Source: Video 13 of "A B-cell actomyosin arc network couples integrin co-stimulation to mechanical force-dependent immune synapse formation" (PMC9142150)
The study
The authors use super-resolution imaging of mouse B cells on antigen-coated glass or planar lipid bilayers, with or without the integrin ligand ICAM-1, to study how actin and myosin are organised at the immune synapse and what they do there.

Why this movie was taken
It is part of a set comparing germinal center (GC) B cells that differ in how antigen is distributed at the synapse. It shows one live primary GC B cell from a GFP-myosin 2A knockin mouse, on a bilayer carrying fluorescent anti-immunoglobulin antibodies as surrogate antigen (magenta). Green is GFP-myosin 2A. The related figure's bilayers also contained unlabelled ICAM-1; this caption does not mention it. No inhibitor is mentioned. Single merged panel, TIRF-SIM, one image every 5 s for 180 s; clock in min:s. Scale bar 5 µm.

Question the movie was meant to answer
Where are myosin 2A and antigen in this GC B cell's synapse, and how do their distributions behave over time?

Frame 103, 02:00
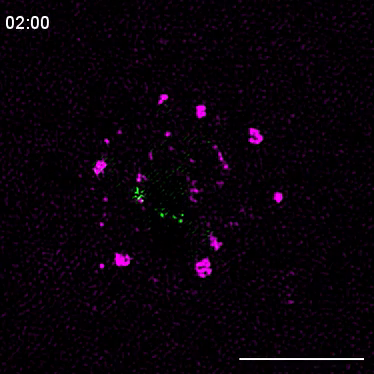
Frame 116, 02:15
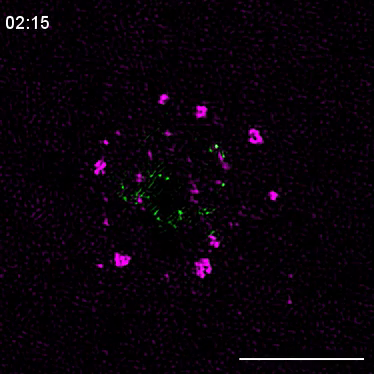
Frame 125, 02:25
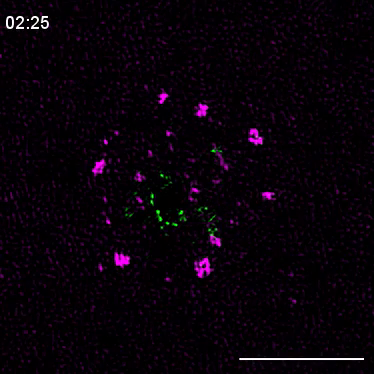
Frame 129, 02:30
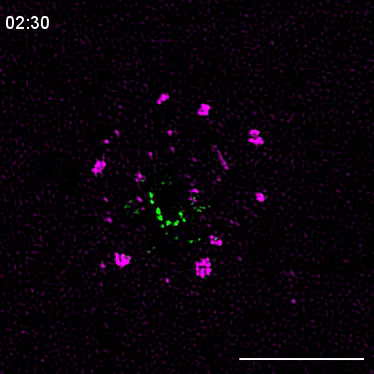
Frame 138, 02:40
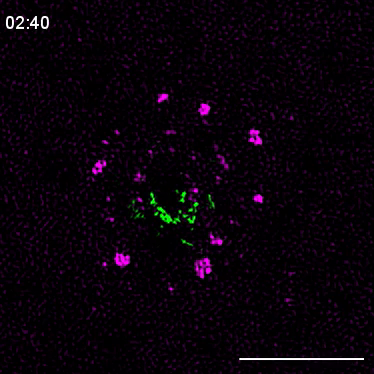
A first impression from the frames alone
An edge antigen cluster steps inward just as myosin first spreads into its half of the contact, about 2 µm away. Seen: this cluster moves about 1.3 µm inward over the movie while larger ones hold. Its main run, about 0.7-0.8 µm, falls near 02:05-02:35. At 02:15-02:25 myosin appears in the facing half of the contact, at the antigen strand, at the inner-edge cluster and between them. None of it touches the moving cluster. The notes treat the movement as myosin-independent because no myosin is adjacent. Inference: a connected actin network could transmit contraction from a distance, or both could follow a local edge retraction. Against coupling: the earlier step at 00:10-00:15 has no comparable myosin on that side, and one coincidence may be chance.

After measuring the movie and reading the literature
Edge antigen cluster steps inward; myosin link unproven
In one germinal-center B cell, one bright antigen cluster at the rim of the contact stepped inward while seven other tracked clusters stayed put; myosin flickered about 2 µm away at roughly the same time, but one movie with two such bouts cannot show whether that myosin caused it.

What cannot be tested comes first. This movie has no actin, membrane marker or inhibitor, and shows one cell with two bouts of movement. It cannot say whether myosin pulled the cluster.

On bilayers, many germinal-center (GC) B cells leave their antigen in clusters near the rim. Here one bright rim cluster moved 1.37 µm inward in three minutes, while 7 of 7 other tracked clusters changed radius by 0.10 µm or less. The bouts were 0.42 µm at 0:05-0:20 and 0.72 µm at 2:05-2:35. Bright myosin stood in the facing half at 2:10-2:25, about 2-3 µm away. Moderate green signal came within 1.5 µm of the cluster in 0 of 37 images. That much is seen.

The coincidence is looser than described. Myosin was already in that half at 0:00 and 1:05-1:20. The cluster shifted sideways from 1:35 and crept inward from 1:55, before bright facing myosin; 18% of the run was done by 2:05. The biggest step spans a fall in myosin, and movement nearly stopped while myosin stayed. Yet about 80% of the run does follow the 2:10 myosin, and comparable myosin also preceded the first step by 10-15 s, so the reader's own counterargument is unsafe.

Spatially, antigen spots nearer the myosin moved only 0.04-0.16 µm during the run, unlike what a shared contraction would do unless they were anchored. The cluster is also not unique: a dim spot on the other side stepped 0.71 µm inward with bright myosin 1.9-5.1 µm away. A correlation with myosin leading by 10 s exists in one of six sectors, chosen afterwards; a window centred on the cluster's direction shows none. The test is weak: perfectly locked artificial steps reach only p=0.056.

I infer (about 65%) local retraction of a thin protrusion or edge, or rim actin flow. In the paper, peripheral GC clusters lie at or near the outline, and the speeds fall within its broad dSMAC distribution, although the mean is nearer its pSMAC rate. Bolger-Munro et al. show antigen clusters riding inward on retracting Arp2/3-dependent protrusions. Kumari et al. show myosin pulses 5-10 s before inward force, but with many beads moving together.

In the other testable movie, Video 12, 0 of 39 peripheral tracks made a comparable run, though that cell had centralized its antigen. The paper itself says only that myosin here has no obvious pattern and looks more transient. What remains is one GC-cell example of a known kind of movement, cause untested.

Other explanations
1. Remote myosin pull through connected actin (about 15%). FOR: about 80% of the run follows myosin at 2:10; upper-right sector myosin leads inward speed by 10 s, r 0.45-0.66; Kumari et al. report myosin peaks 5-10 s before contraction energy. AGAINST: circular-shift p 0.03-0.16 uncorrected, in 1 of 6 sectors chosen afterwards; a window centred on the cluster's direction gives r 0.05-0.23, p 0.31-0.54; x>200 gives p 0.08-0.42. Nearer spots static, earlier onset, stop while myosin persists. Power is very low: injected perfectly locked steps reach only p=0.056, so a null is not evidence of independence.
2. Dim or out-of-focus myosin acting locally (about 10%). Green>60 within 1.5 µm in 0 of 37 images, but the display is thresholded; not excluded.
3. Unrelated events paired by chance (about 10%). FOR: total myosin rises over the whole contact to 2:40.
4. Drift, bleaching or reconstruction artefact (<1%). AGAINST: static neighbours, lasting displacement.

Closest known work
Nearest, opened: PMC6591008 (Bolger-Munro 2019): BCR-antigen microclusters in actin-rich protrusions move inward as these retract, Arp2/3-dependent, peripheral actin about 2.5 µm/min. Differs: A20 cells on APCs or coated glass. Left as new: only a GC-cell example with myosin imaged.
PMC9142150 (source, opened): inward cluster transport with stalls, transient M2A in this class of GC cell; tracking is in naive primary cells.
PMC6599028 (Kumari 2019, opened): myosin II pulses precede inward, coordinated peripheral bead movement by 5-10 s. Closest to the remote-pull reading; differs: gels, many beads move together, naive cells.
PMC8236648 (WASp in GC B cells, passages opened): peripheral protrusions and uneven periphery width; no single-cluster/myosin timing in the passages read.
PMC6917489, PMC10715734, PMC9047714: abstracts only.

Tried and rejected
First tracker run used wrong seed rows; its track and distance outputs are void and were redone in a check (its total-myosin trace remains usable). Cell footprint from low-level GFP ends inside the cluster, so edge retraction could not be measured. Sector correlation is positive only in a sector chosen afterwards. My earlier claim that only this cluster moves was dropped after a check. Greedy linking swaps identities for fast movers. Video 12 tracks on the burned-in clock were removed and the count redone.

